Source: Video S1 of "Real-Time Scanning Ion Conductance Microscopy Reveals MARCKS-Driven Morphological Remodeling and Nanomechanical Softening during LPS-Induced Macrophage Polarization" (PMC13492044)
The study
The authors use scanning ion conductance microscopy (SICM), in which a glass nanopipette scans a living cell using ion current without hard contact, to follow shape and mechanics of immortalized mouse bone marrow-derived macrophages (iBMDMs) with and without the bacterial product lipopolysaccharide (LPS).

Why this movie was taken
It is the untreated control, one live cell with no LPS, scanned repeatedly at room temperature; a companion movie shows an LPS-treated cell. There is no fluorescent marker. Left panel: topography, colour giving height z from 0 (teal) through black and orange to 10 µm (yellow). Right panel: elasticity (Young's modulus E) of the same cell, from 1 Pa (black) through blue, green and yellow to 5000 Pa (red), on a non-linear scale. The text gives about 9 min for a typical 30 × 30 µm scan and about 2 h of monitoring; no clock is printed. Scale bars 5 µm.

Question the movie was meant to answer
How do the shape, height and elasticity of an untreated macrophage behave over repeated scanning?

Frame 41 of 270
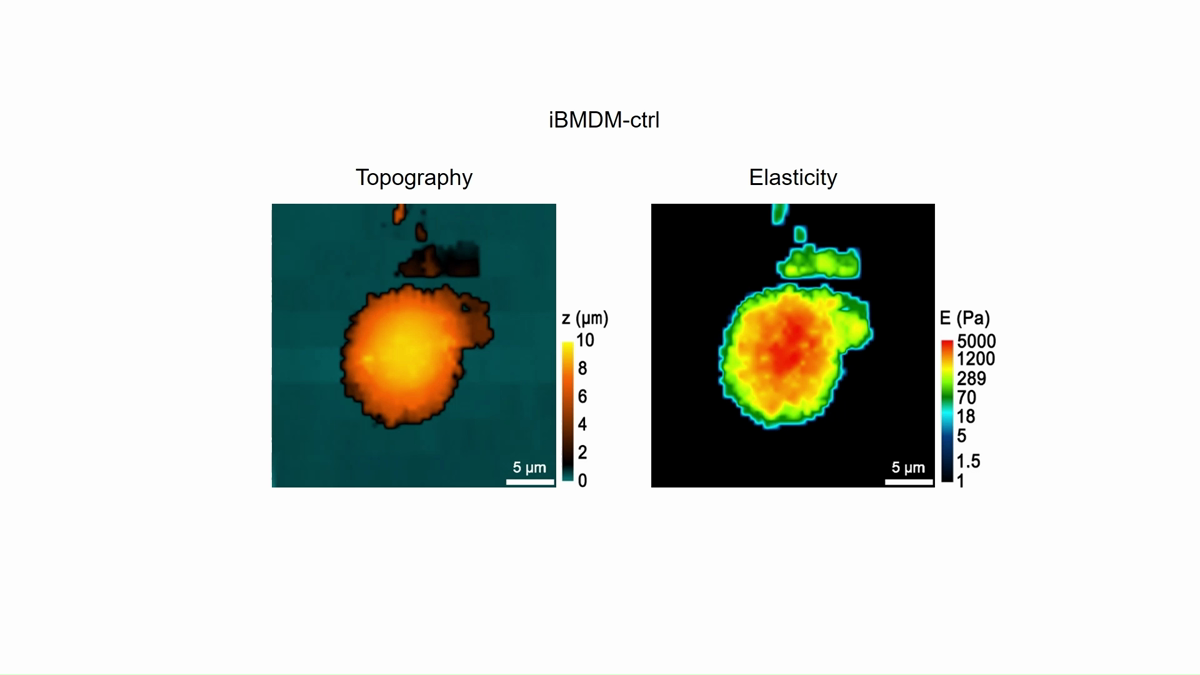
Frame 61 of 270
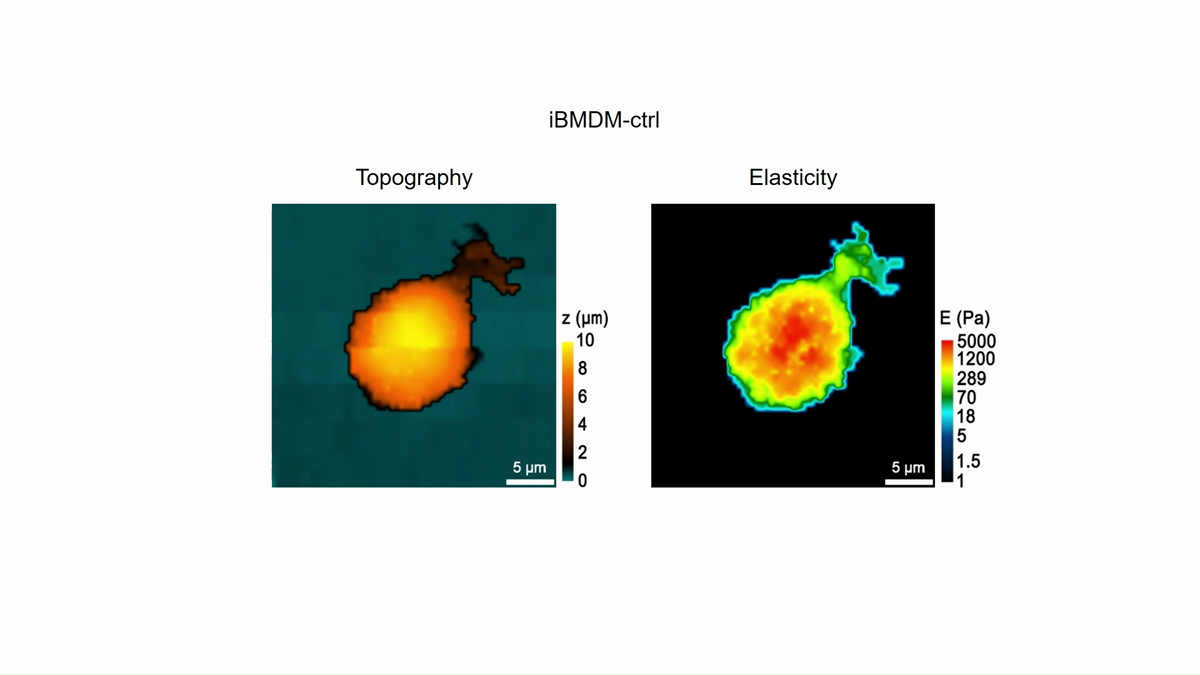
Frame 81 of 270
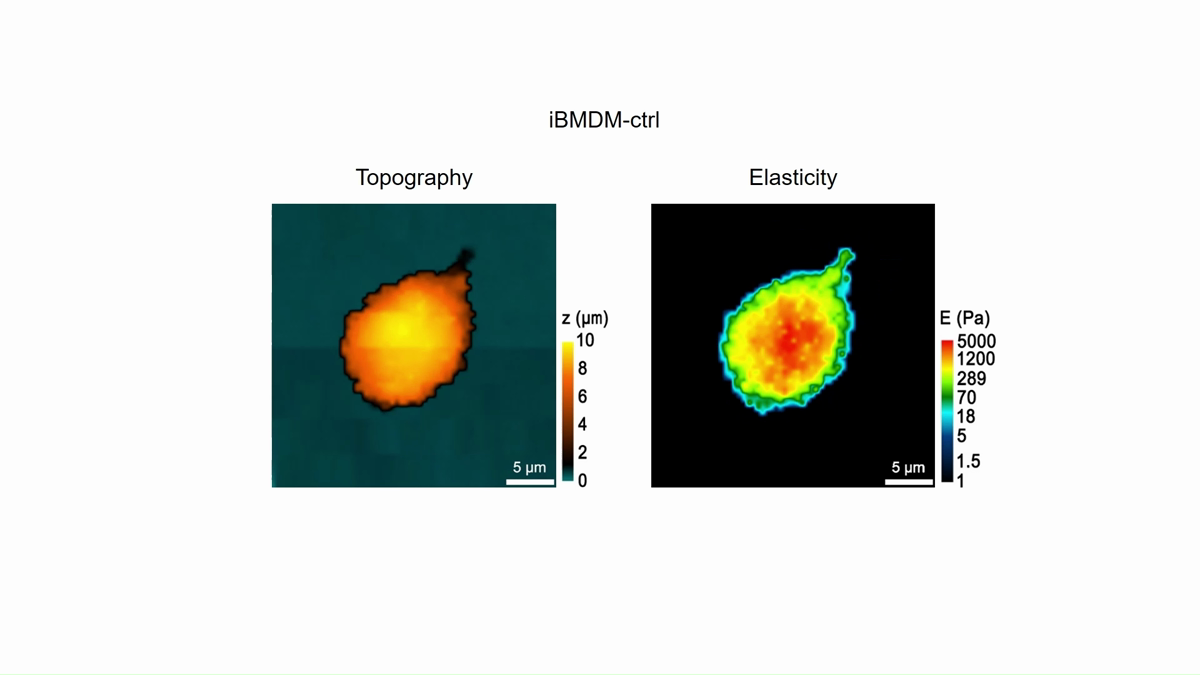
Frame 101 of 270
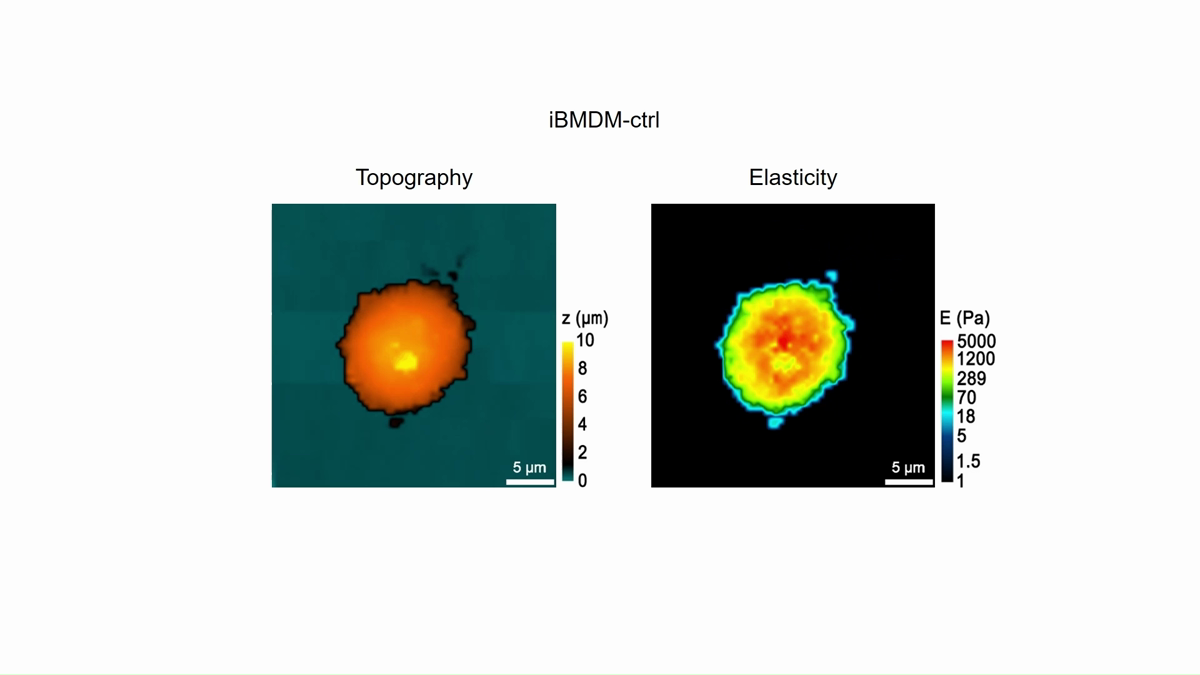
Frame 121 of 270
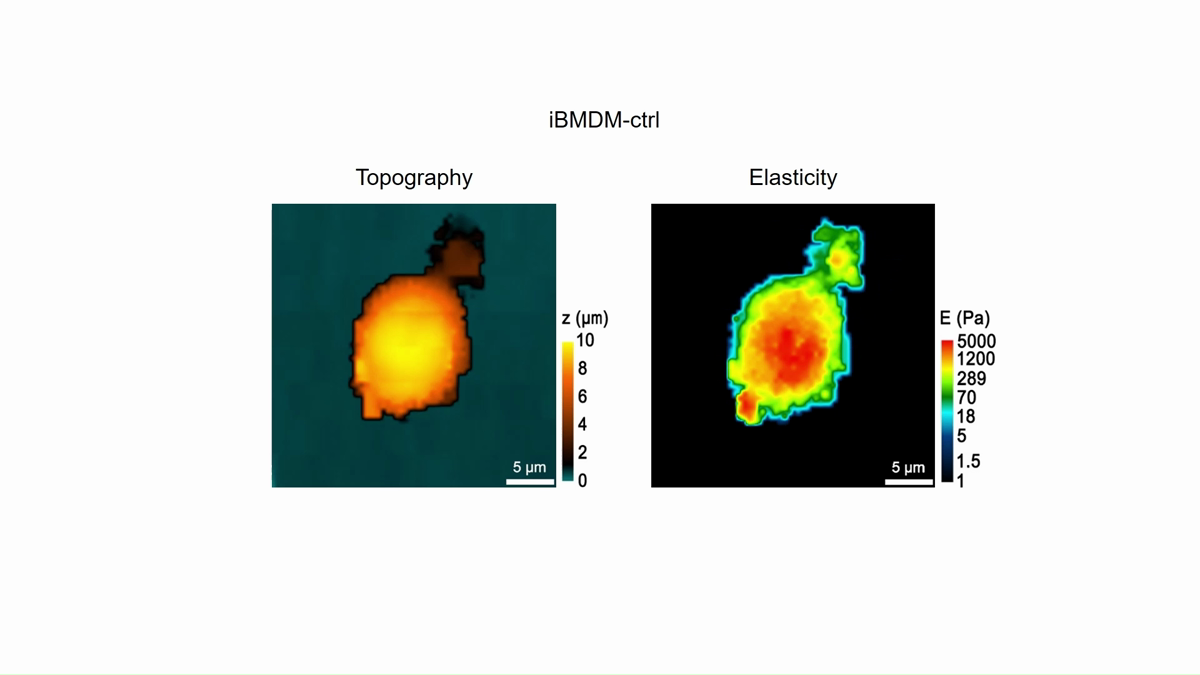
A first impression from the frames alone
The cell repeatedly uses one edge site, which keeps low, soft remnants. Seen: a lobe (41), branched arm (61), stalk (81), specks (101), new lobe (121), then spike or specks (161-241) occupy nearly the same area. Established: retracting cells can leave adhesive membrane fibres. Inference: residual adhesions, membrane tethers or local actin regulators may act as a short-term memory that favours renewed protrusion. A soft remnant preceding a second lobe at the same spot is more specific than general edge activity.

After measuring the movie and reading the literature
Resting macrophage re-extends mostly at two ends
In one untreated macrophage, thin material stayed at or returned to the upper right in 11 of 14 scans and the opposite end was active in 9, but only one full lobe regrew at the upper right, and no test here shows that the residue left there guides new growth.

The tests that would decide this cannot be run here: more untreated cells, faster sampling, an adhesion marker, or removal of the residue. One that could be run, prediction of later protrusion sites from earlier ones, came out against site memory.

What is seen is real. The movie holds 14 scans of one untreated macrophage, which the paper calls round with minimal changes. In 11 of 14, thin material lay at the upper right: a lobe, an arm nearly 8 µm beyond the usual radius, a stalk, specks, a second 7 µm lobe, then a spike and specks. Its centre stayed within about 2.4 µm, and control areas were almost empty.

Two parts need trimming. The image is assembled from tiles about 36 pixels wide, and the slab of scan 3 and lobe of scan 7 end in straight lines at tile borders. With 9 minutes per scan, a moving lobe was probably cut up, so branches and detached pieces should not be read literally. And 'soft' is not secure: tiny residues read 5-10 Pa beside a dish masked to 1 Pa, while the larger lobes are no softer than the low cell rim.

Is the site reused because of the residue? Counting scans as independent gives p = 0.00015, but a residue that stays is counted each time. Keeping neighbouring scans together gives 0.04 or 0.18. Only one full lobe regrew, plus a spike. In scans 8-14 protrusions did not favour that site (p 0.83-0.97), and more area lay at the lower left than the upper right (27.6 against 11.5 µm²).

The first reader missed that second end, occupied in 9 scans against 2 for each flank. A two-ended cell is my leading reading at about 45%, not a firm one. An axis set by scans 1-7 predicts scans 8-14 when scans are rotated separately (p 0.002-0.015) but not when the half is rotated as a block (0.08-0.17). The body's long axis wanders from 30° to 98°, and the last large lobe, at about 280°, is off the axis. Chance with one persisting structure remains a strong rival.

The LPS cell has no preferred sector (p = 0.61), but it is treated and spreading, and over six scans neither cell shows a significant axis. A control cell in Fig S7 shows no arms.

Cause and mechanism are untested. Protrusion memory (PMC7877599) and footprints (PMC8257581) are established; what remains new is one example in one resting macrophage.

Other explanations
1. Residue or adhesion memory favouring regrowth (first reader), about 10%. For: a full NE lobe in scan 7 after the scan-6 residue, about 6° from the earlier mean direction; a 3.5 µm spike in scan 11. Against: NE residue or spike persisted in scans 8-13 with no full NE lobe; the next large lobes were at about 256° (scan 9) and 282° (scan 14); held-out same-site p 0.83-0.97.
2. One persisting structure plus chance reuse, about 35%. For: block-aware p 0.04-0.18, held-out axis block p 0.08-0.17; a random second lobe falls within 30° of the first 1 time in 6 (arithmetic). Against: axis p 0.002-0.015 when held-out scans are rotated separately, and nearly empty NW flank.
3. Fixed attractive spot in the dish, about 5%. Nothing is seen there in scans 1, 2, 14; an invisible chemical patch is not excluded.
4. Scan artefact as whole cause, about 5%. Tile steps lie about every 36 px and the scan-3 slab and scan-7 lobe have straight edges at y 71-72, so detached slab, branches and areas are untrustworthy (a lobe moving during a 9 min scan is the likely reason, inferred). This does not explain one oblique site over 11 scans, and the LPS movie shows no such bias.

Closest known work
Nearest: PMC7877599 (opened at passages): memory of pseudopod position (about 20 s) and of polarity axis (about 2 min) in Dictyostelium, with similar memory in neutrophils, mesenchymal stem cells and a fungus. Same: non-random, recurrent protrusion positions. Differs: far shorter than the 9 min scan interval here, moving cells, no residue.
PMC8257581 (opened at passages): cells leave long-lived footprints that ease adhesion and polarise them toward visited areas; static spreading cells have active poles at both ends. Differs: micropatterned migrating cells, larger scale, tested by conditioned substrates.
PMC4167701 (opened at passages): lamellipodia advance and retract repeatedly over filopodial adhesions, in about a minute, in fibroblasts.
PMC2777839 (opened at passages): hours-long SICM of living cells with changing processes; no site reuse in the passages read.
PMC2668753 (abstract only): ordered, non-random pseudopods. PMC9786993 (abstract only): retraction fibres left by migrating cells.
Left as new: only one unlabelled resting macrophage example over 14 SICM scans.

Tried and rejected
The independent-scan p = 0.00015 is not used as evidence of reuse, because one persisting structure is counted repeatedly. Site memory was tested on held-out scans and came out against. Softness rejected: residues are mixed with the masked dish. A border artefact (constant 7.04 µm² entry) was removed by blanking the edges. Stage drift not separately measurable (no fiducial); the NE centroid spread is 2.4 µm. The core mask absorbs broad lobes (scans 8, 10), so their areas are underestimates. An LPS-versus-control contrast was reduced: neither is significant over the first 6 scans. Searches returned no report of reused protrusion sites in resting macrophages by SICM; the search covers titles and abstracts of open papers only.

